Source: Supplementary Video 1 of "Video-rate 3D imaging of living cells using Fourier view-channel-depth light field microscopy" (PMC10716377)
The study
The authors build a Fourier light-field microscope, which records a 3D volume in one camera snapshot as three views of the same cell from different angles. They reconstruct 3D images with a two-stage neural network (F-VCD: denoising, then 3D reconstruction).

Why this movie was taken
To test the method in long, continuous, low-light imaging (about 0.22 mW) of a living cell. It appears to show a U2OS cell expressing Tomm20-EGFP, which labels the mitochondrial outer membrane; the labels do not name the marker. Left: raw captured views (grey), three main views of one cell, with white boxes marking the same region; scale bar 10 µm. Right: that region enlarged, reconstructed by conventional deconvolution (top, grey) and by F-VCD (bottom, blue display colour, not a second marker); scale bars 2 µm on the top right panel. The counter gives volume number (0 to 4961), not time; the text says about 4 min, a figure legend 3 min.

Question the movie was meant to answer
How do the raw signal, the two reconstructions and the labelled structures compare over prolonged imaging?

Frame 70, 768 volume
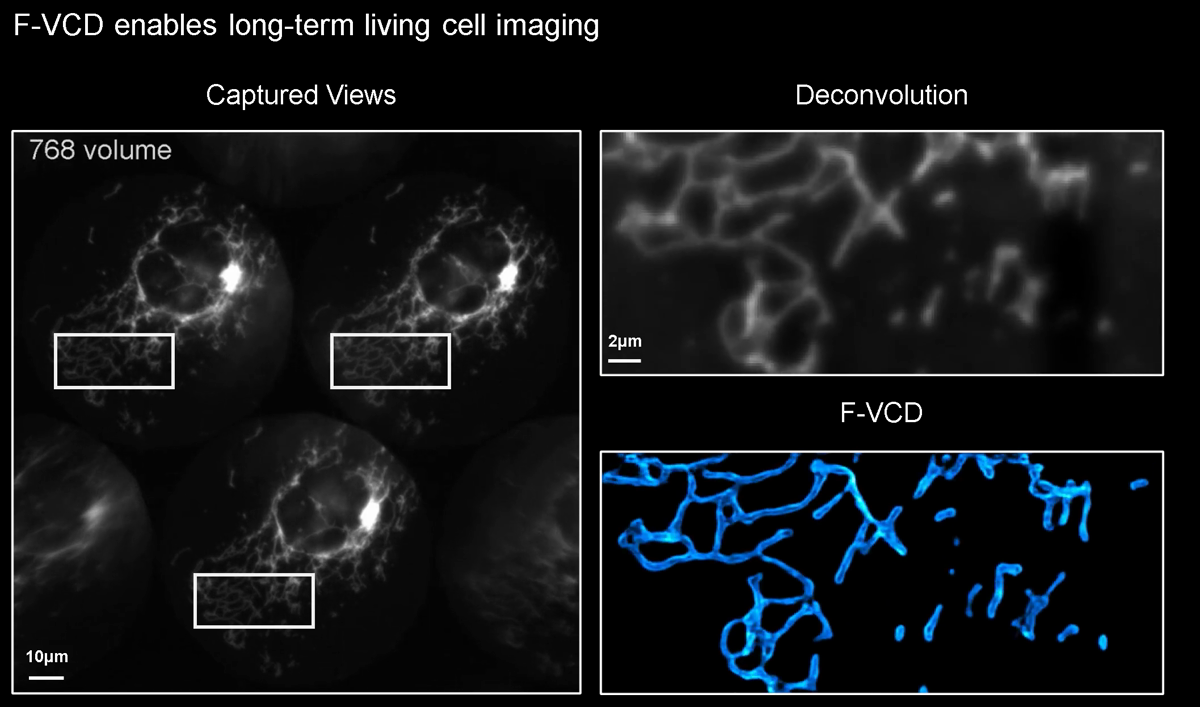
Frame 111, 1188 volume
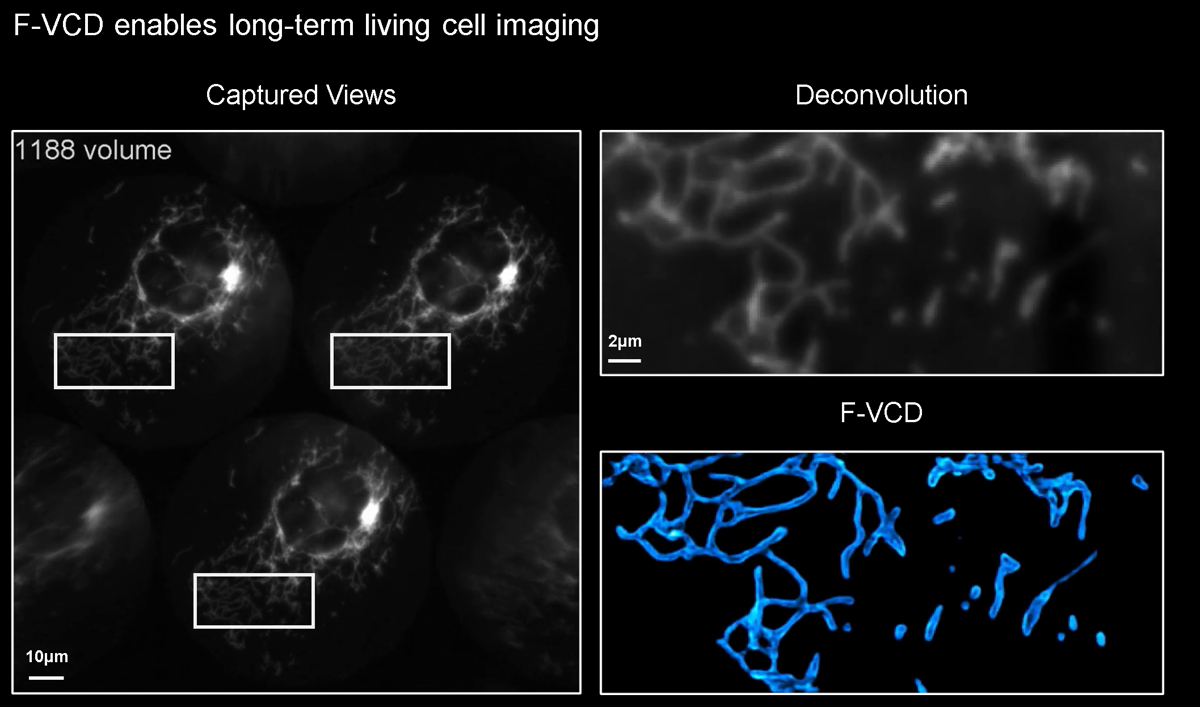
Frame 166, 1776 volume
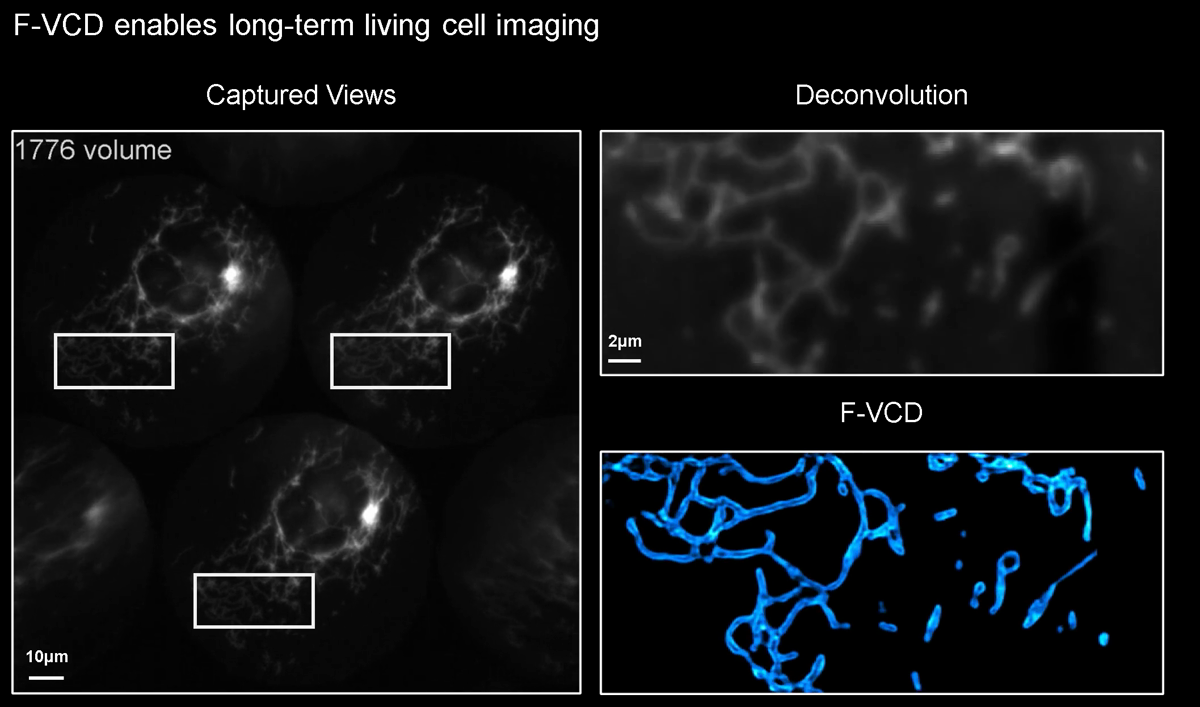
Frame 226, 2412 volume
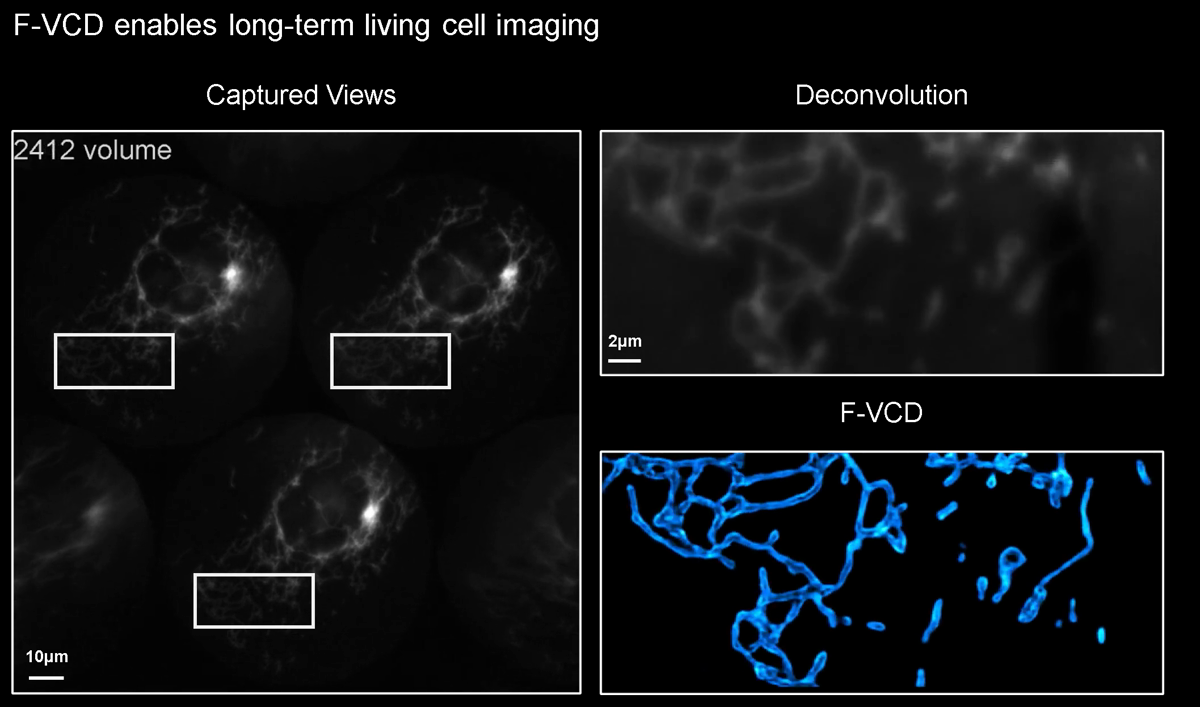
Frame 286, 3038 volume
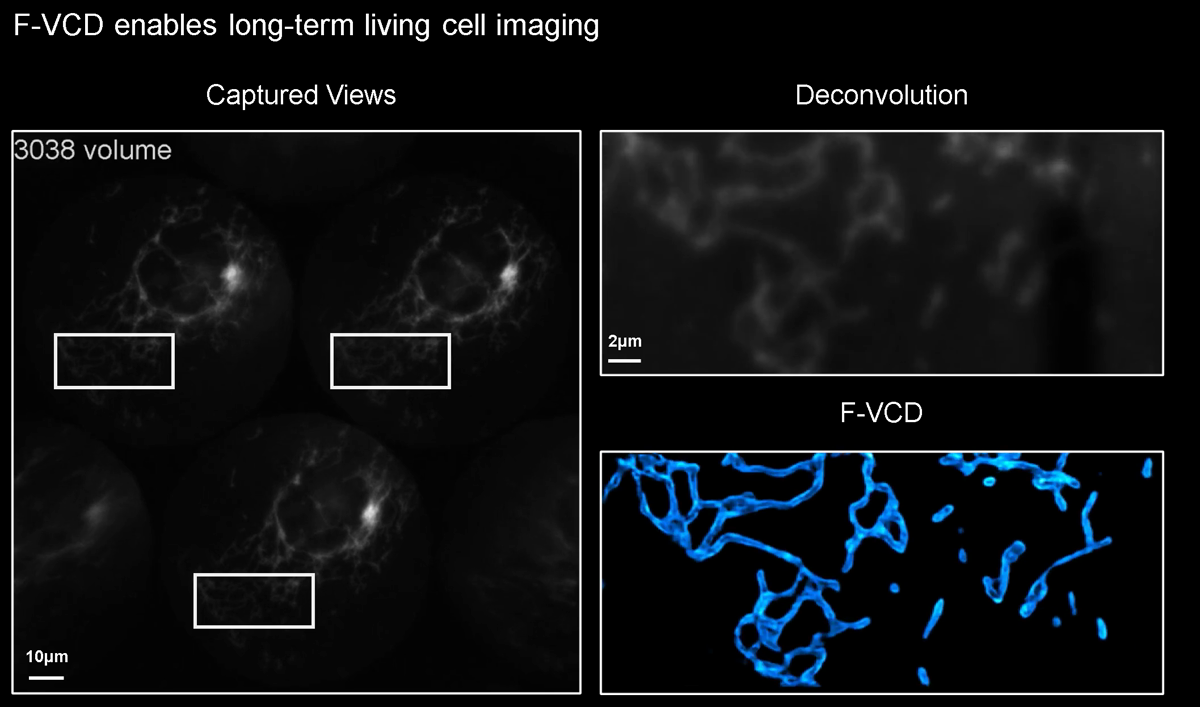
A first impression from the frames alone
A branched mitochondrion becomes a bulb with a very thin tail, and that tail later becomes a lasting strand. Seen: between frames 70 and 82 the branched free mitochondrion becomes a thicker rod with a fine tail, within several seconds and with little movement of its body. The tail points to the neighbouring cluster, later joins a piece released from that cluster, and by frames 231-286 looks closer to an ordinary tubule in calibre. Known: kinesin can draw thin tubules, and thin mitochondrial nanotunnels have been described. Inference: the cell may be building a bridge by first pulling a thin tube and then filling or thickening it. Deconvolution has a dark strip here, so F-VCD calibre alone is weak evidence. The raw views support the later strand's course.

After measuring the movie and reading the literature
Mitochondrion sends out thin tube, joins neighbour
In one event in one cell, a free mitochondrion is drawn out into a thin tube whose tip moves about 3 micrometres in roughly five seconds and, over a minute later, appears to join a piece that has come off a neighbouring cluster; this matches the known behaviour called mitochondrial dynamic tubulation, and whether the tube later fills out is unsettled because the measurements disagree on when.

This is one event in one cell. The movie carries a single outer-membrane marker, so the motor, membrane continuity and sharing of contents cannot be tested.

A small branched mitochondrion, briefly linked by a fine thread to the hook-shaped one beside it (frames 64-67), loses that link and sends an arm towards the cluster at upper right. From frame 69 to 79 the tip travels about 2.9 um, in about 5 s if volumes were taken at 20 per second as in Fig. 5b. The body hardly moves and the area of body plus tail stays at 3.3-4.0 um2. This fits a tube being drawn out, and does not fit a second mitochondrion passing by.

The tail is not invented by the network. In both raw views that can be measured it is absent at frames 51-66 and present at 85-125, and deconvolution shows it. The third view could not be measured because the drawn box crosses it. The blunt tip at x about 1096 is probably a reconstruction seam.

A vertical piece leaves the cluster near frame 209, touches the tip by 224, separates at 230 and is in contact at 240-270. The strand lasts to the end, with a neck that sometimes breaks in the reconstruction.

The claimed filling is unsettled. F-VCD width goes from about 245 nm to 329-355 nm at frames 246-285 and about 400 nm later, while none of four other control regions widens steadily; the joined piece does widen. Raw brightness relative to that piece rises before the join (view A 0.34 to 0.51, view B 0.25 to 0.46), but does not rise after it, falling to 0.35 and 0.25 in view B and to the floor in view A. Deconvolution rises against a fading rod. Since the three disagree on timing and the late raw signal is faint, I put real thickening at about 40%.

The best description is mitochondrial dynamic tubulation. The source paper names, tracks and plots it, though the figures viewed do not show this event. PMC7478960 reports thin tubules of 80-350 nm, KIF5B as the motor, later fusion into the network, and a tubule that thickened. PMC10998583 reports the same body-and-tail shape and its fates. Kinesin is inferred from those papers. What remains new is only the calibre time course of one tubule, and it is not established. A test would image outer membrane and matrix together at higher resolution through tip contact, and measure signal per length in unprocessed data.

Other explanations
1. Apparent thickening from low signal, changing depth or reconstruction (about 55% for the thickening). For: raw ratio falls after the join while F-VCD width rises; tail is near the raw floor after frame 246; ROI contrast falls from 6.3 to 2.9. Against: 0 of 4 other controls widen, and view B rises early in absolute terms. 2. Real filling, by membrane flow from the body before the join or from the prong after it (about 40%; evidence above). 3. A separate thin mitochondrion sliding past or coming into focus (about 5%). Against: the tip starts at an existing arm and advances in steps; area is steady. 4. Network invention of the tail (below 3%). Against: raw A and B and deconvolution. 5. Tail-autotomy fission (PMC10998583) as later fate (about 25%): for, neck gaps at 154, 380, 434; against, the neck is reconnected in between and at 461.

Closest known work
PMC7478960 (opened), nearest: MDT in Cos-7 cells with Tom20-GFP; tubules 80-350 nm, rapidly extended and retracted, driven by KIF5B; subsequent fusion needed for the network; a tubule became thicker before a nucleoid entered. Same: outer-membrane marker, thin tail, later joining, change of calibre. Differs: cell type, motor tested, higher resolution. PMC10998583 (opened): body-tail mitochondria whose tubules retract, fuse or break; U2OS among the cells. Differs: focus on breakage. PMC6513570 (not opened; abstract): nanotunnels in muscle by electron microscopy. PMC10716377, the source (opened): MDT as a class. What is left as new: only the time course of one tubule's calibre around joining, which is not established here. The original MDT paper (reference 11 of PMC7478960) was not found in the searches.

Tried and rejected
My first reading, that the raw views show no rise in the tail's brightness, was too strong: a check finds a rise before the join and none after. A fixed-line raw profile was contaminated by the box border and strand movement. Window 85-92 in a check had a bad fit. Seam search by column gradient gave no unique seam. Tail width at frames 401-425 (576 nm) is a failed fit. The hook and dots boxes in a check change shape and are not used as width controls. The tail value at frames 51-66 in a check (133 nm) precedes the tail. View C could not be profiled.

